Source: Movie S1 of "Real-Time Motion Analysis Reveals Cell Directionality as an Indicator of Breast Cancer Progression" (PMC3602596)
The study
The authors compare the motion of human breast cell lines of the MCF10A series, which represent different stages of breast cancer progression and are called M1 to M4. They use time-lapse imaging with particle image velocimetry, a method that measures local speed and direction of motion from image to image, and also test the growth factor EGF and the lipid LPA.

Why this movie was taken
It is the control-condition recording of M1, the immortalized, non-transformed MCF10A mammary epithelial line (label M1 in the frame). Cells were grown overnight in a culture insert on collagen IV-coated glass, starved of serum for 5 h, and filmed in 0.1% horse serum without added EGF or LPA. The insert had been removed, leaving cell-free space beside the sheet; here the sheet is at the right and the open space at the left. Single panel, phase contrast, 10× objective, no fluorescent marker. One image every 2 min for 12 h; no clock in the frames. Scale bar 100 µm.

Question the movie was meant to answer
How do M1 cells at the edge and deeper in the sheet behave over time when open space is available, in speed, direction and coordination with neighbours?

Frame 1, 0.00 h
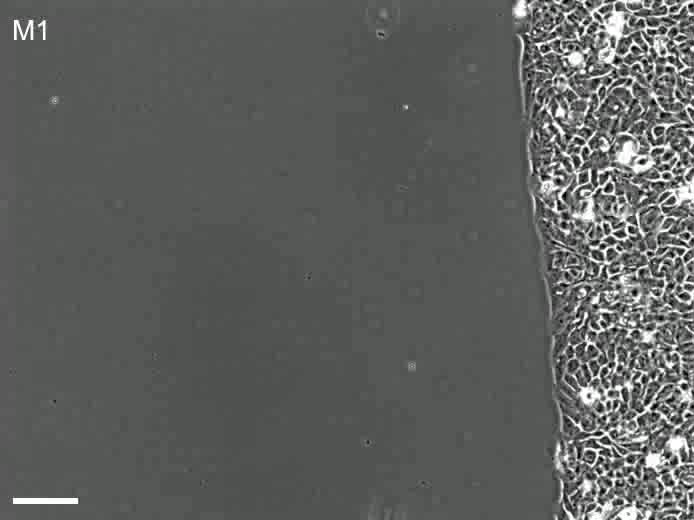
The MCF10A sheet is a confluent layer of non-transformed mammary epithelial cells. In such layers, E-cadherin junctions tie neighbours together and pass actomyosin tension between them, while integrins grip the matrix, here collagen IV. A cell can advance by pushing out a Rac- and Arp2/3-driven lamellipodium, gripping the matrix and pulling on the cells behind. Contact on all sides normally limits this, so removing the insert gives edge cells a free side without the debris and damage of a scratch. The movie tests whether that space alone, with little serum and no added EGF or LPA, makes edge cells migrate, and whether motion spreads to deeper cells and aligns them. EGF is a strong motility cue for MCF10A, so this is a low-drive baseline.

At this moment the sheet still keeps the shape of the insert wall: its margin is nearly straight, with no leader cells or finger-like outgrowths, and the collagen ahead is empty of cells. Behind the margin the cells are small, polygonal and tightly packed, mostly some 15–20 µm across, so the tissue is crowded; some near the edge look flatter or elongated. Scattered phase-bright, rounded cells are probably dividing, dying or loosely attached on top. One frame cannot show whether any cells are already moving.

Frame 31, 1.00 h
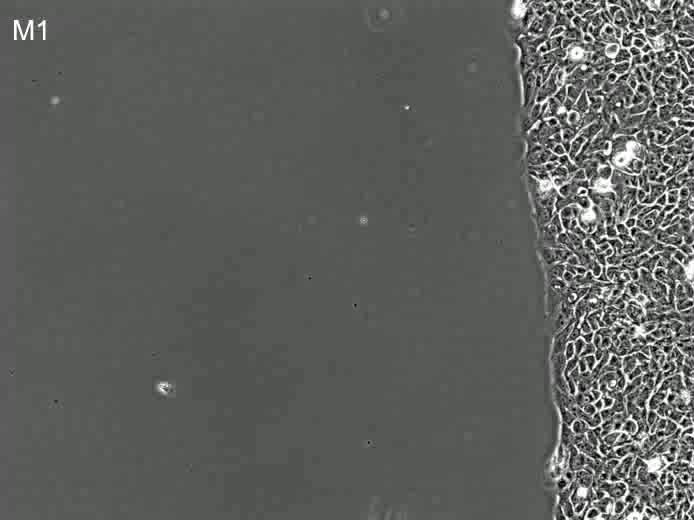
Over the first hour the edge cells begin to respond to the free space, but only by spreading. The margin moves outward by a few micrometres at most, less than one cell diameter, and unevenly: it turns from nearly straight to gently scalloped, and its bright phase halo thins in places, as expected if edge cells are flattening. They are probably extending low lamellipodia onto the collagen IV, each at its own pace, though these are not resolved here. No leader cells or fingers appear.

Behind them, cells change shape and shift slightly against their neighbours, with no obvious common drift toward the space. So any pull from the edge has not yet visibly aligned deeper cells, as might be expected without added EGF.

One rounded cell near the lower margin elongates, looks double by about 0.5 h and then flattens into the layer, suggesting it completed division, though detachment is possible. Another cell, farther up, rounds at about 0.5 h and stays round, perhaps entering mitosis or dying.

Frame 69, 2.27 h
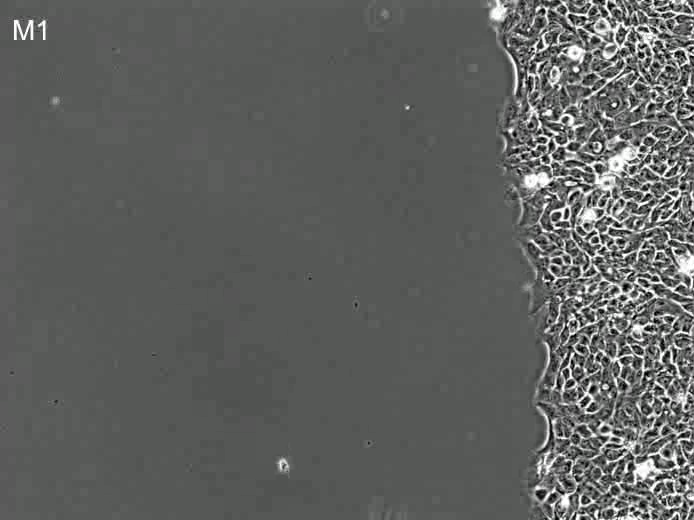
The edge cells have gone from spreading to advancing, so free space and collagen IV appear to be enough to start migration without added EGF. The most advanced stretches move out by roughly one cell diameter or slightly more, and some speed up after about 1.6 h. The margin becomes clearly scalloped: low, flat cells push out at the points, while bright, smooth concave arcs between them lag. The points are probably lamellipodia gripping the matrix. The arcs may be contractile actomyosin edges pulled between them, though phase contrast cannot show this.

The motion also spreads inward. Cells within about 80 µm of the margin move outward at some 15 µm/h, and those more than 150 µm back already average about 7 µm/h, mostly toward the space. In other sheets motility likewise starts as a wave that travels from the edge into the bulk (PMC7235313). Two rounded bodies just behind the margin, already separate early on, shift outward with it. Several farther back barely move, so they are probably loose or stuck objects that report the layer poorly. In the upper sheet, a patch several rows back flattens and some borders elongate, suggesting that crowding is easing. No finger has formed.

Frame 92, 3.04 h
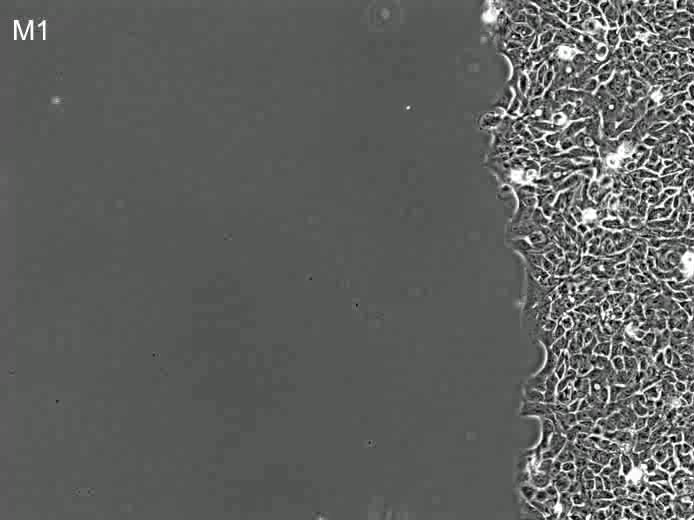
The edge cells keep advancing, and outward motion now reaches as deep as the sheet is visible. The leading points gain about another cell diameter, while the concave arcs move out by only a fraction of one, so the scallops deepen. Protrusion is probably concentrated at the points, with the arcs held back by tension or weaker adhesion. At the most advanced bulge, one edge cell becomes bright-bordered by about 2.7 h and later juts out with a rounded outline. It could be an early leader or a partly rounded cell, but there is no multicellular finger yet.

Behind this bulge, many cells elongate toward the space, as expected if junctions transmit traction. Cells near the margin move outward at about 17 µm/h and those more than 150 µm back at about 11 µm/h, over nine in ten local patches heading toward the space. The pull, or the room it makes, therefore fades only gradually with depth. Some deep rounded bodies hardly move while cells around them do, so they are poor reporters.

Of the two rounded bodies near the margin, one dims as if respreading. A deeper cell rounds by 2.4 h and stays bright, perhaps in mitosis.

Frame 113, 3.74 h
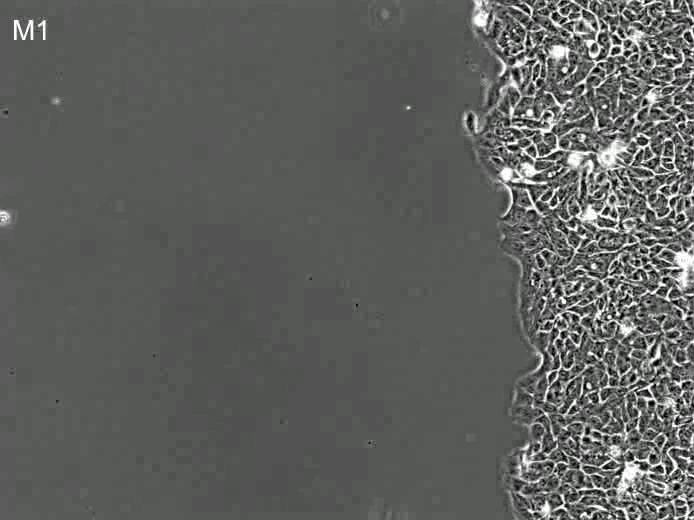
The edge keeps advancing at a similar pace, and its motion is now shared almost evenly through the visible sheet. The leading points gain up to about one cell diameter. Cells near the margin move outward at about 16 µm/h and those more than 150 µm back at about 13 µm/h, nearly all toward the space. This small loss with depth fits traction passed through cell junctions, perhaps together with crawling by the deeper cells themselves. Several bright rounded bodies lag behind the cells around them and one hardly moves, so they probably lie loosely or are stuck.

The margin is also partly evening out. The arc near the lower end largely fills by 3.74 h, and low cells spread into the notch above the leading bulge, while other arcs persist. Lamellipodia from the flanks probably close these gaps, perhaps helped by contraction of the arc.

The jutting cell at the bulge flattens, then by 3.61 h becomes a bright-rimmed oval. That weakens the early-leader reading: it may be entering mitosis or losing adhesion, yet the neighbours still advance. A second cell several rows back rounds by about 3.3–3.4 h, with the same ambiguity.

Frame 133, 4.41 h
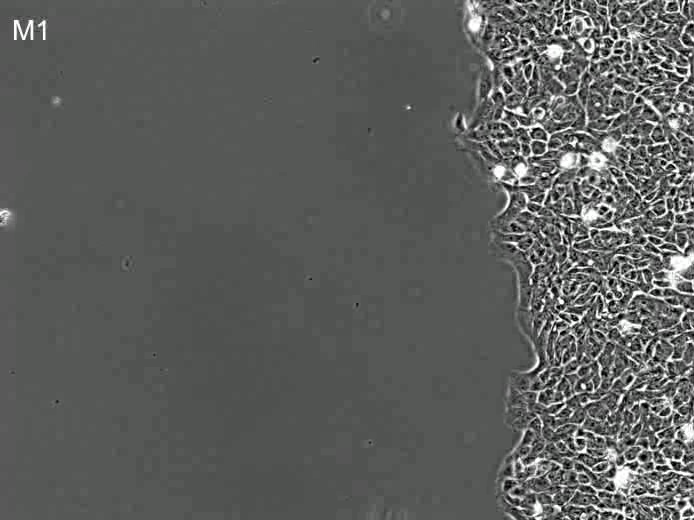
The edge cells keep advancing at much the same modest pace, still unevenly: the leading bulge and lower flank gain roughly half to one cell diameter, the bright concave arcs only a fraction. Near the lower end, the site of the filled arc is now a smooth oblique margin. The next arc above it persists and tightens as its lower flank moves on. Protrusion at the points probably still outpaces arc closure there.

Deeper cells keep moving out with the edge, at about 12 µm/h more than 150 µm back against 16 µm/h near the margin. They are slowest, about 7 µm/h, behind the middle margin, so coupling reaches deep but differs between regions. The rounded pair behind the margin and the bright cluster several rows back move with this flow, while a neighbouring bright body stays still as cells pass it. Beneath the cluster, elongated cells that had converged on it become rounder, suggesting local tension eases, and the cluster resolves into three separate bodies.

The oval cell at the bulge travels with its neighbours and narrows by 4.41 h without visible division. It probably remains attached, perhaps starting to respread.

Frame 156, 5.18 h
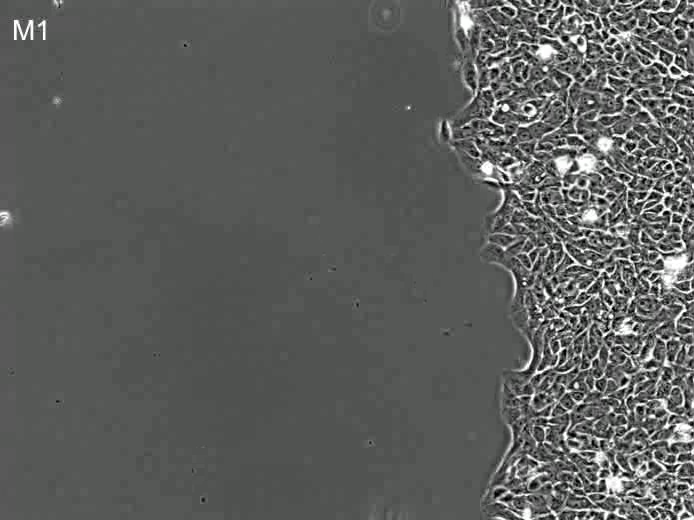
The edge cells keep advancing at the same modest pace, and the leading bulge is sharpening into a short wedge. Its tip and the lower flank gain about one cell diameter, while the concave arcs move only a fraction. Cells behind the tip narrow toward it, and a patch farther back looks broader and flatter, so tissue there is probably being stretched as well as translated. This is still a broad protrusion, not a finger.

The former oval cell becomes a slim body lying across the tip and stays at the front. It neither detaches nor visibly divides, but its poor spreading makes it an unlikely source of the pull; flatter neighbours probably supply it.

Deeper cells follow steadily: those more than 150 µm back move outward at about 11 µm/h against 16 µm/h near the margin, most strongly behind the wedge and most slowly, about 6 µm/h, behind the middle margin. One bright body stays still as they pass, so it is not part of the moving layer. The inner member of the rounded pair becomes irregular and dimmer, perhaps respreading or dying.

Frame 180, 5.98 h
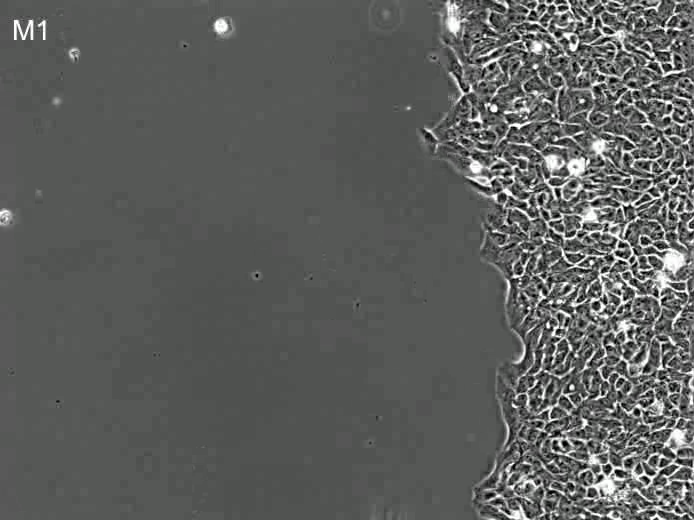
The edge cells keep advancing at a similar pace, and the wedge is becoming more pointed while the gap beside it closes. The slim cell at the tip looks compact until about 5.45 h, then tapers outward and gains roughly one cell diameter by 5.98 h. It is probably re-gripping the collagen, so my view that it was unlikely to pull may need revising; being pushed or carried forward remains possible. Cells along the wedge's lower flank lie stretched along a nearly straight margin, suggesting edge tension.

Just below, the bright concave arc fades and fills gradually as low cells spread into it. The notch farther down becomes shallower but persists, so closure is local.

The deeper sheet keeps following, at about 10 µm/h more than 150 µm back against 15 µm/h near the margin, fastest behind the wedge. The rounded cells there shift outward by over half a cell diameter, while one nearby body stays put as the layer moves past it. The inner member of the rounded pair loses its brightness and compact outline, still consistent with either respreading or death. The round body in the open space drifted in from outside; it did not leave the sheet.

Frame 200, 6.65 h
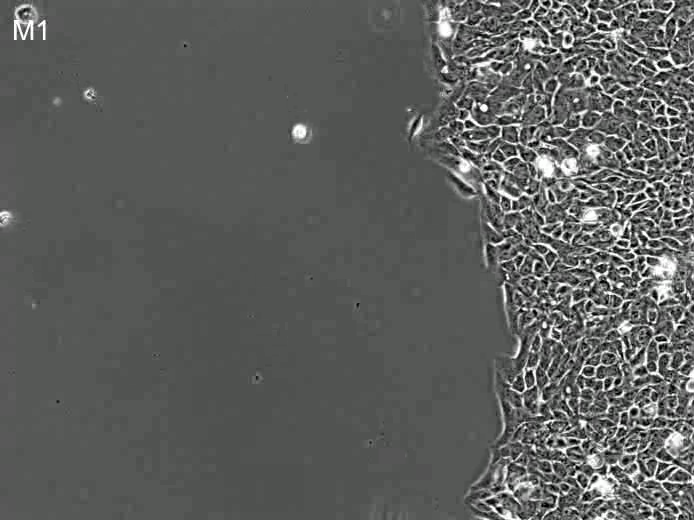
The edge cells keep advancing, but the gain shifts from the wedge tip to its upper flank. Cells there fill much of the notch beside the tip and move out by about one cell diameter, while the tip gains little more than half. The slim cell swings round to lie across the tip instead of pointing outward, which weakens my re-gripping idea; flatter neighbours may carry it.

Below the wedge, scallops give way to a straighter border. One flat lobe narrows to a taut-looking bright line by about 6.55 h without advancing, while the adjoining arc creeps outward. A lamellipodium may have retracted, perhaps under contractile edge tension, though this is not resolved. On the wedge's lower flank, one edge cell becomes a compact, bright-rimmed spindle, probably less spread.

Deeper rows still flow toward the space, at about 10 µm/h more than 150 µm back against 16 µm/h near the margin. Rounded cells behind the wedge and the cluster deeper in drift outward with them, while one bright body stays fixed and is passed by its neighbours. Near it, another cell rounds from about 6.4 h, perhaps entering mitosis or dying.

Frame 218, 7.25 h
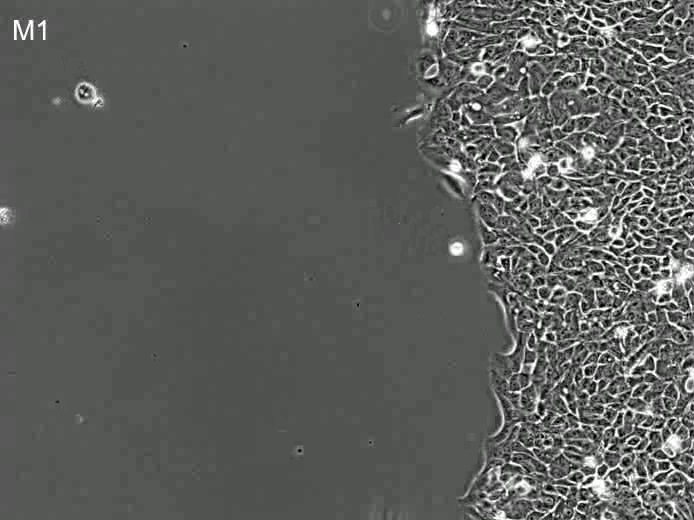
The edge cells keep advancing at a modest pace, and the wedge is turning from a point into a blunter front of flat cells. The slim cell at its tip swings back to point outward by 6.75 h, then juts ahead on a narrow inner attachment and puts out a thin extension by 7.25 h. It may be a weakly attached leader, so last interval's sideways turn was poor evidence against re-gripping. Low cells below it also push out by roughly half a cell diameter, so it does not lead alone.

Farther down, the straighter border I described bows in again: the upper end of the bright arc advances while its middle lags. The next arc barely moves, as if held by edge tension.

Deeper rows follow at about 10 µm/h, roughly 70% of the pace near the margin, and more slowly, about 7 µm/h, behind the lower margin where the edge itself lags. The bright cluster shifts outward with them, over half a cell diameter. Nearby bright bodies shift little and one deep one moves inward against the flow, so these sit loosely and report the layer poorly. A cell behind the upper margin rounds by about 7.05 h, possibly entering mitosis or dying.

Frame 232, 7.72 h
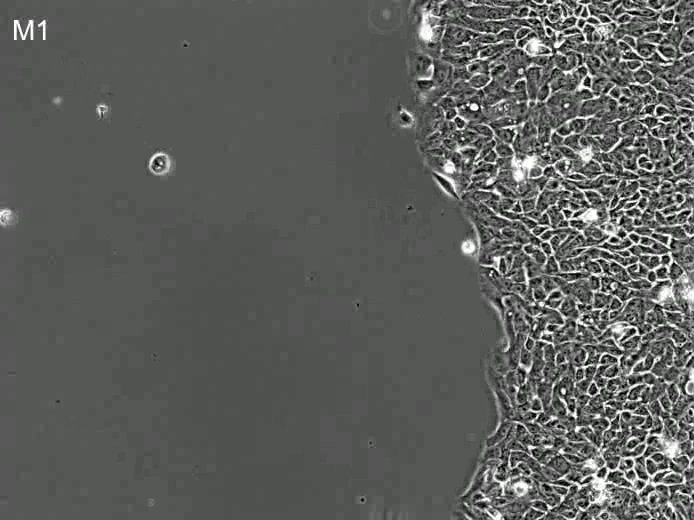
The edge cells keep advancing, and deeper rows keep following. Behind the wedge's lower flank, many cells over several rows are longer and lined up toward the space, an alignment that has built up gradually, as expected if junctions pass traction inward. Cells more than 150 µm back move outward at about 10 µm/h against 17 µm/h near the margin, and at only about 5 µm/h behind the lower margin. The bright cluster shifts outward with this flow, while two bright bodies deeper in barely move and so are poor reporters.

The slim tip cell draws in its extension and becomes compact by about 7.65 h, with a clear gap opening behind it, yet does not fall back. That weakens the leader reading; it may be gripping poorly. Cells on the upper flank advance by nearly a cell diameter without it, and the lower bright arc dims and creeps outward, as if its cells are flattening.

The rounded cell behind the upper margin loses its bright outline after 7.25 h and respreads beside a neighbour that was already there, so no division is visible. Another beside the bright cluster dims by about 7.5 h, perhaps also leaving a rounded state. The round body from the open space reaches the margin by 7.32–7.42 h, then moves outward with it, probably pushed or stuck to edge cells.

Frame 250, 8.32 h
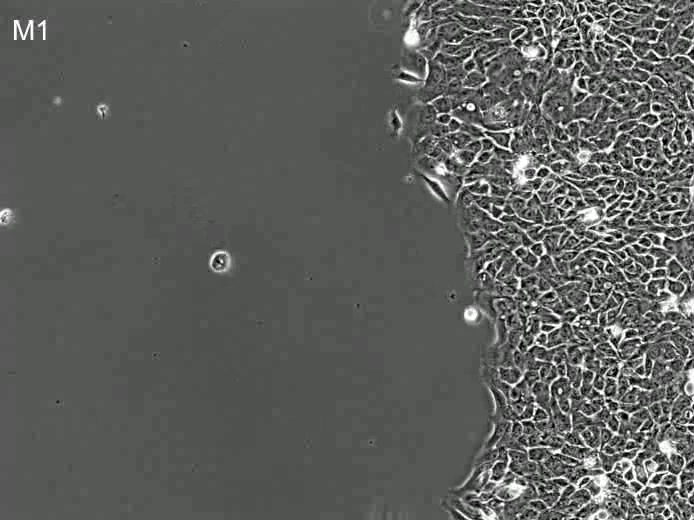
The edge cells keep advancing by roughly half to one cell diameter, and the front below the wedge is evening out. The concave margin there fills to a nearly straight border and the lower bright arc shortens, so lagging cells are probably spreading and gripping the collagen. The lowest arc remains bowed.

On the wedge's upper flank, an edge cell narrows from about 8.0 h into a slim spindle pointing outward, while the old tip cell lengthens along the margin. Both move forward with flatter neighbours, so they may be contracted or loosely joined cells rather than leaders.

Several rows back, one cell broadens into a large flat area with a visible nucleus, suggesting crowding eases by spreading. The deeper rows keep moving out, at about 9 µm/h more than 150 µm back against 15 µm/h near the margin, but only about 3 µm/h behind the bowed lowest arc. Deep motion thus tracks how far the local edge advances, as expected if traction is passed inward. The bright cluster rearranges and lags this flow, so it is probably loose.

The round body from outside slides along the margin after about 7.9 h, so it was not firmly stuck to edge cells as I suggested.

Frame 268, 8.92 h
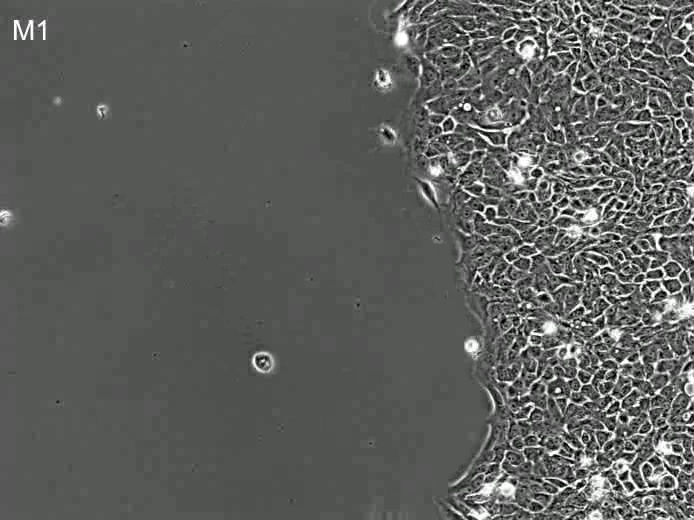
The edge cells keep advancing, by about half a cell diameter along much of the margin below the wedge. The bright lower arcs barely shift, and the lowest smooths into a taut-looking curve, consistent with contractile tension outweighing protrusion there.

At the wedge, the outward-pointing spindle pulls in its inner end from about 8.4 h and rounds by 8.6 h, leaving a gap of some 30 µm to the margin, crossed by at most a faint strand. The old tip cell, also clear of the margin, becomes compact by 8.9 h. Cells that have let go like this cannot be pulling the sheet, which advances without them. They may be entering mitosis or loosening their grip.

Deeper in, a cell several rows behind the middle margin rounds at about 8.5 h, becomes two adjacent bodies by 8.7–8.8 h and then dims, favouring division. Other cells brighten or round nearby, with less certain fates. The sheet more than 150 µm back still moves outward at about 9 µm/h, against 16 µm/h near the margin, and more slowly behind the lower arcs. The bright cluster resolves into two bodies and lags, and its deeper neighbour stays fixed, so neither follows the layer.

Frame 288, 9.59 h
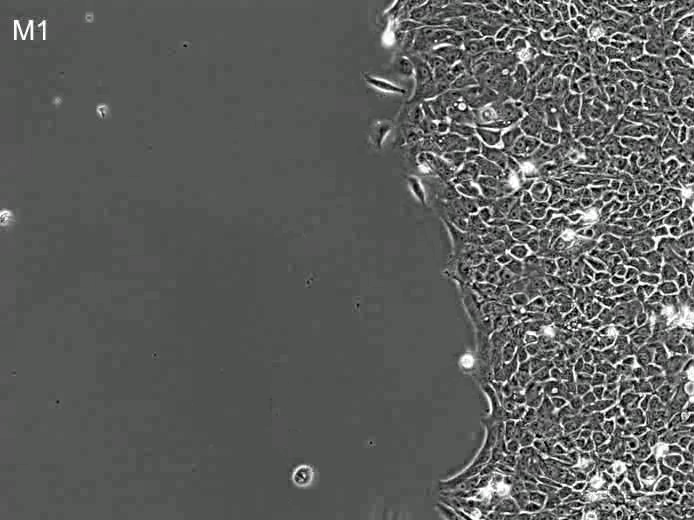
The edge cells keep advancing by roughly half a cell diameter, and the two rounded cells at the wedge now re-extend. The upper one is compact until about 9.03 h, sprouts pointed processes by 9.16 h, is three-cornered by 9.26 h and becomes an outward-pointing spindle by 9.59 h. No second cell appears, so a temporary loss of grip fits better than the mitosis I suggested. Its shape suggests several protrusions competing until one axis won. Its inner end nears the margin again as the gap narrows to under 20 µm, partly because the sheet catches up. The lower one dims and flattens more gradually. Behind the upper one, the sheet margin remains a smooth arc, so it is not visibly pulling out a finger.

The middle margin moves out but bows into shallow arcs. At the lowest arc the outer point gains about half a cell diameter while the middle lags, consistent with edge tension.

Behind the middle margin, the paired bodies fade into the layer by about 9.16 h, as expected for daughters respreading. The deep sheet moves outward at about 9 µm/h, roughly 70% of the pace near the margin, while the bright cluster and deeper bright bodies lag behind it.

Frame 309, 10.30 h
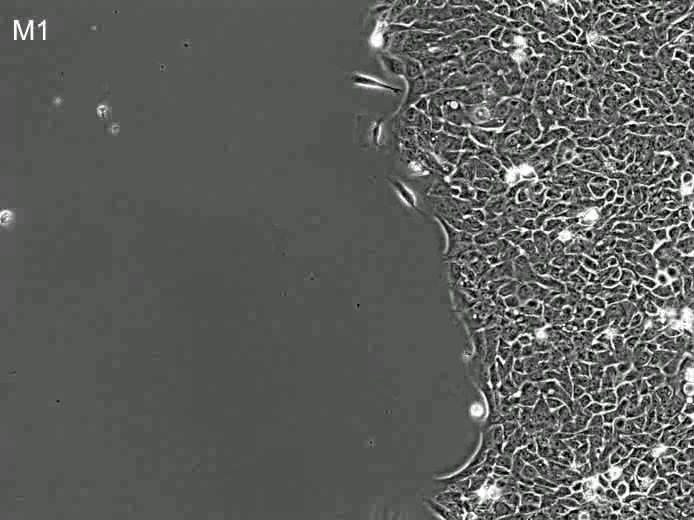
The edge cells keep advancing, by roughly half a cell diameter or less, with traction and edge tension still competing. Below the wedge, an edge cell on its flank stretches into a long spindle by about 9.96 h, then partly shortens but keeps an outward point, probably extending and then taking up slack. The arc beside it brightens and bows more clearly as it moves out, consistent with a taut contractile edge between gripping points, while the lowest arc only creeps.

At the tip, the upper spindle lengthens outward while its inner end stays near the margin. The lower cell narrows again, so its flattening was not lasting respreading.

Cells behind the upper edge look more stretched toward the space. The deep sheet follows at about 10 µm/h more than 150 µm back, with similar speeds behind all parts of the margin, though some bright bodies lag it. Deep in the sheet, one cell rounds by 9.96 h and appears as two adjacent bodies by 10.30 h, a division away from the free edge. The loose round body slides farther along the margin, confirming weak attachment.

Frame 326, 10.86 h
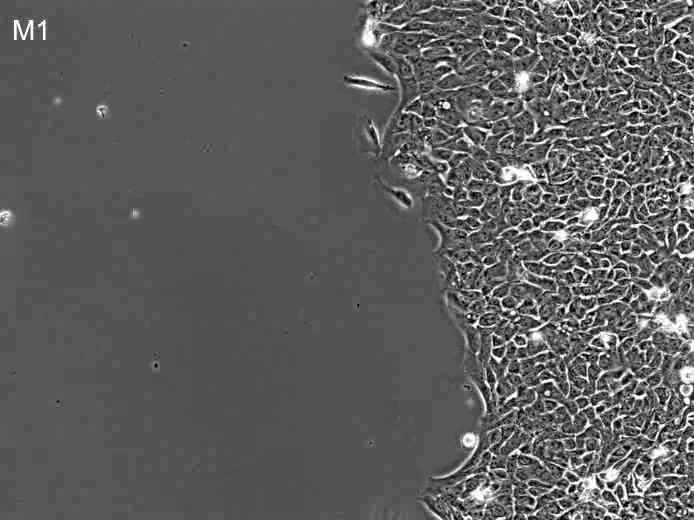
The edge cells keep advancing by about half a cell diameter, with protrusion gaining slightly on edge tension in places. The bright arc beside the flank spindle moves outward and shortens, probably because flat cells spread in from its ends. Lower down, cells behind a concave stretch lie elongated along the margin, and the lowest arc only creeps, so tension probably still restrains these parts.

At the wedge, the upper spindle moves outward with the margin behind it. The flank spindle's body gathers near its inner end by about 10.76 h while a thin outer process persists, so it probably keeps a grip without pulling strongly. The margin behind the lower tip cell fills in as flat cells catch up.

The deep sheet still moves outward at about 9 µm/h, some 70% of the pace near the margin, with cells aligned toward the space over several rows. Two bright bodies behind the upper edge slide more than a cell diameter along the sheet and merge in outline, so they probably lie loosely on top. The deep paired bodies lose their bright halo and flatten by about 10.5–10.6 h, as daughters do. A neighbour touching them then rounds by about 10.65 h and is an irregular double shape by 10.86 h, probably dividing in turn.

